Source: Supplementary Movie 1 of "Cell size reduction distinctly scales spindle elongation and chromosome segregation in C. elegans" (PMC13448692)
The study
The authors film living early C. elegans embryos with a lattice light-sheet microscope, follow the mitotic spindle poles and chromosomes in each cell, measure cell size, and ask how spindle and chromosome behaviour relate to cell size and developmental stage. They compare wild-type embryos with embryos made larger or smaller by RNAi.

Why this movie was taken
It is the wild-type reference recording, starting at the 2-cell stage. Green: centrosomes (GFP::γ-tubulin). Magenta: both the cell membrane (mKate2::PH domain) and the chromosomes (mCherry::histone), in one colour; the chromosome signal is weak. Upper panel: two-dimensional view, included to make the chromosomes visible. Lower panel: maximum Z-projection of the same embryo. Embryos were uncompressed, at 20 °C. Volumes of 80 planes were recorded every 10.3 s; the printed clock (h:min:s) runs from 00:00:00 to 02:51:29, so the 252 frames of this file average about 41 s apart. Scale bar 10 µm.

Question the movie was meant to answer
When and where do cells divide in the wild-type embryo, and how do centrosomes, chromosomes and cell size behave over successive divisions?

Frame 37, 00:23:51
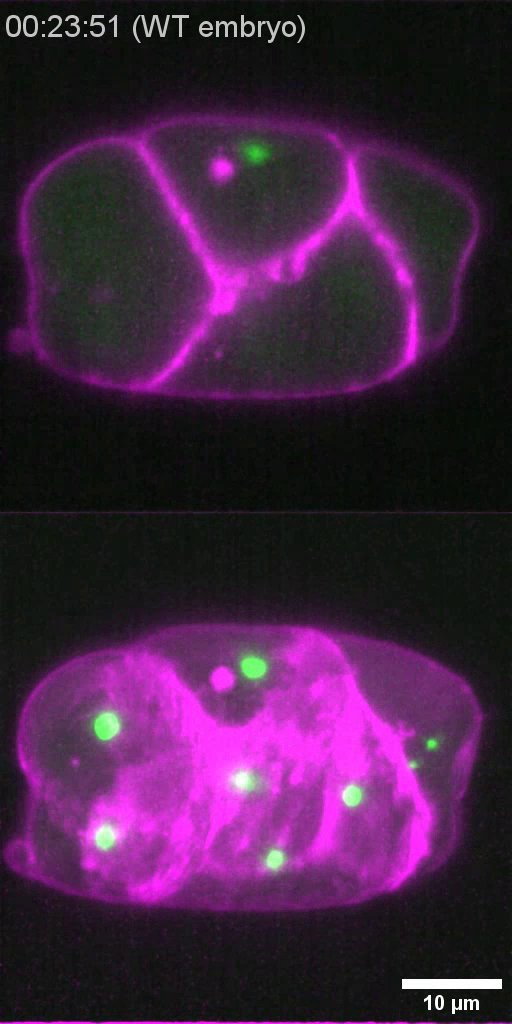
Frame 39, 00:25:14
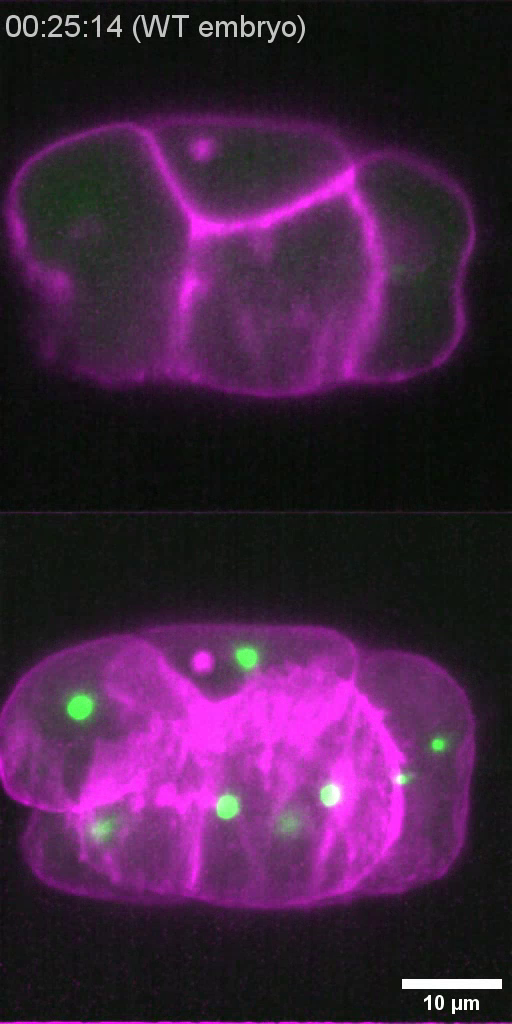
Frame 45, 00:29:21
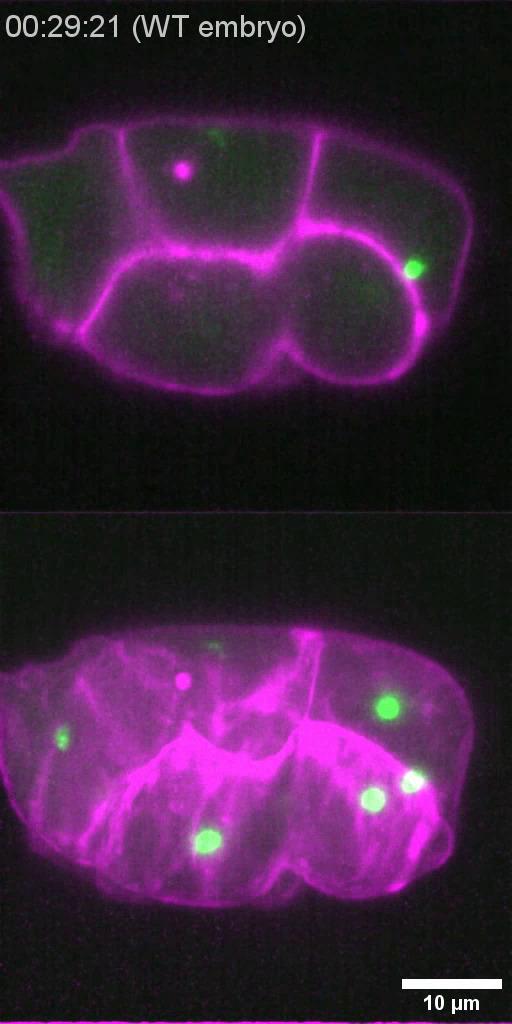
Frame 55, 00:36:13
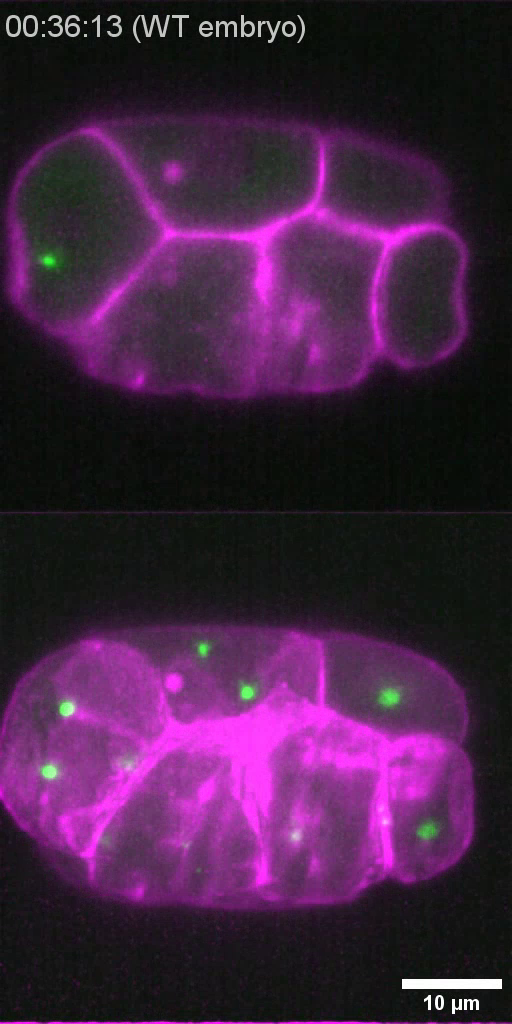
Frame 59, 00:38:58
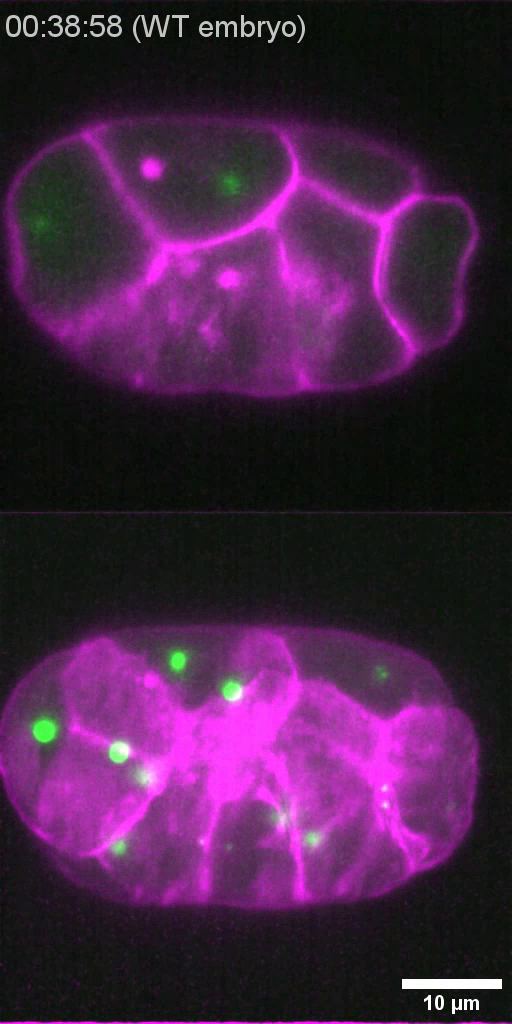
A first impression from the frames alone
The probable engulfed polar body stays beside one centrosome through two spindle cycles. In frames: from 23:10 to 43:46 the body lies about 2.5–4.5 µm (projected) from one γ-tubulin focus in every sampled frame. That holds through ABp's anaphase, the following interphase and the next anaphase. It goes to one daughter with that pole. Established: phagosomes can be carried toward microtubule minus ends by dynein. Inference: the phagosome may be held in the centrosome's aster, which would fix which descendant inherits it and perhaps where it is degraded. In a cell this size chance could keep it near a pole some of the time, but less easily through anaphase, when the poles are far apart.

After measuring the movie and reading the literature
Eaten polar body does not ride one centrosome
A swallowed polar body lies near a spindle pole in the first division after it is eaten in two of three worm embryos, but it moves away afterwards and is no closer than chance easily allows, so these movies do not show that the centrosome holds it.

The deciding tests, 3D tracking in the raw volumes and dynein or microtubule perturbation, could not be run. What follows rests on three embryos.

A C. elegans embryo carries a small dead cell, the second polar body, which an AB daughter normally eats early in the 4-cell stage (PMC11581207). The movie fits: the polar body is at the anterior tip in frame 1, enters the ABa/ABp furrow in frames 13-16, and a round bright body is inside ABp from frame 32. Identity is inferred, since it is hidden in frames 17-31.

The first reader proposed that the body stays beside one centrosome through two spindle cycles. In the first spindle it does lie about 3 µm from a pole in the same slice, in 2 of 3 embryos (WT 3.3-3.4 µm; ani-2 2.7-3.2 µm). In the third, C27D9.1, a similar body is 7.1-8.9 µm away in 4 of 5 measured frames. In both embryos where it starts close, it moves away afterwards: to 5.1 µm projected in WT and 5.5 µm in the slice in ani-2. New WT foci then appear 4.4-5.3 µm off.

The second WT spindle looks close in projection, 1.8-3.1 µm. But in frames 59-64 the apparent near pole gives no signal in the body's slice, while the far pole does. Using the paper's mean 8-cell spindle length, the near pole is about 4-7 µm away at frames 59-62. That borrows an average.

Chance does about as well. Random points in the cell outline are as close or closer in 17-32% of cases for the first WT spindle and 18-56% for the second. A rough 3D model gives 12-19% at frames 36-37 and over 60% at frames 60-61.

Some measurements go the other way. Projected distance falls from 5.3 to 2.1 µm over frames 53-60. In the second WT anaphase the body does not retreat, and at frame 66 it is 3.1 µm from the pole. Frames 63 and 64 reach 12-15% with automatic outlines. In ani-2 the body is 1.9-3.2 µm projected from a pole at frames 52-58, before the distance grows to 4.7-6.1 µm. Inheritance with the nearer pole is geometry, not evidence.

The paper does not mention the body; Fig. 2a shows one beside an ABp centrosome, unlabelled. Figs 1-3 and S1 do not plot it. Engulfment is known; I found no paper on centrosome attachment.

Best reading: a passively placed phagosome in a small two-poled cell, about 85%. Weak attraction in mitosis is not excluded, but is not shown.

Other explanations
1) Phagosome held or drawn in by the aster through dynein: about 10%. For: the items under AGAINST above; small endosomes move to centrosomes in the zygote (PMC5552355). Against: retreat in 2 of 2, absent in C27D9.1, out-of-slice pole in the second WT spindle, unremarkable null. Weak or intermittent attraction is not excluded.
2) Shared space: body and poles both kept out of the nucleus and spindle. Compatible with the best explanation; excluding the mid-spindle lowers most fractions a little and raises a few.
3) Projection artefact only: explains much of frames 59-62, but not the same-slice frames 36, 37, 66 or ani-2 30-34.
4) Body is not the polar body (chromatin or midbody): about 5%. It is compact, round, separate from the chromosomes in frames 63-64, and lasts to about frame 122.

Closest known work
PMC11581207 (opened, passages): AB blastomeres engulf the second polar body 5±2 min after the 4-cell stage; histone signal disperses 10±3 min and disappears 86±19 min after uptake. Same object and stage; no distance to centrosomes in the passages read. PMC5087666 (opened, passages): released midbodies engulfed with asymmetric inheritance; different cargo. PMC5552355 (opened, passages): early endosomes carried to centrosomes in the zygote; the proposed mechanism, but for small organelles. PMC7759381 (abstract only): organelles move inward in frog asters, then mostly halt. What is left as new: only unlabelled distances in three embryos, which do not establish an association.

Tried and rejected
Constant association: rejected. First detector split saturated foci, replaced. First null run crashed. Automatic outlines for WT 32-37 were too small and notched, redrawn by hand with 60-64; ani-2 and C27D9.1 outlines stay automatic and some are rough. My earlier statement that C27D9.1 was 7-9 µm away in three of five frames was a miscount: it is four of five. C27D9.1 body after frame 35 is of uncertain identity and was left out of the null. Ellipsoid cells in the 3D nulls use assumed depths. Later WT cycles were viewed, not measured.

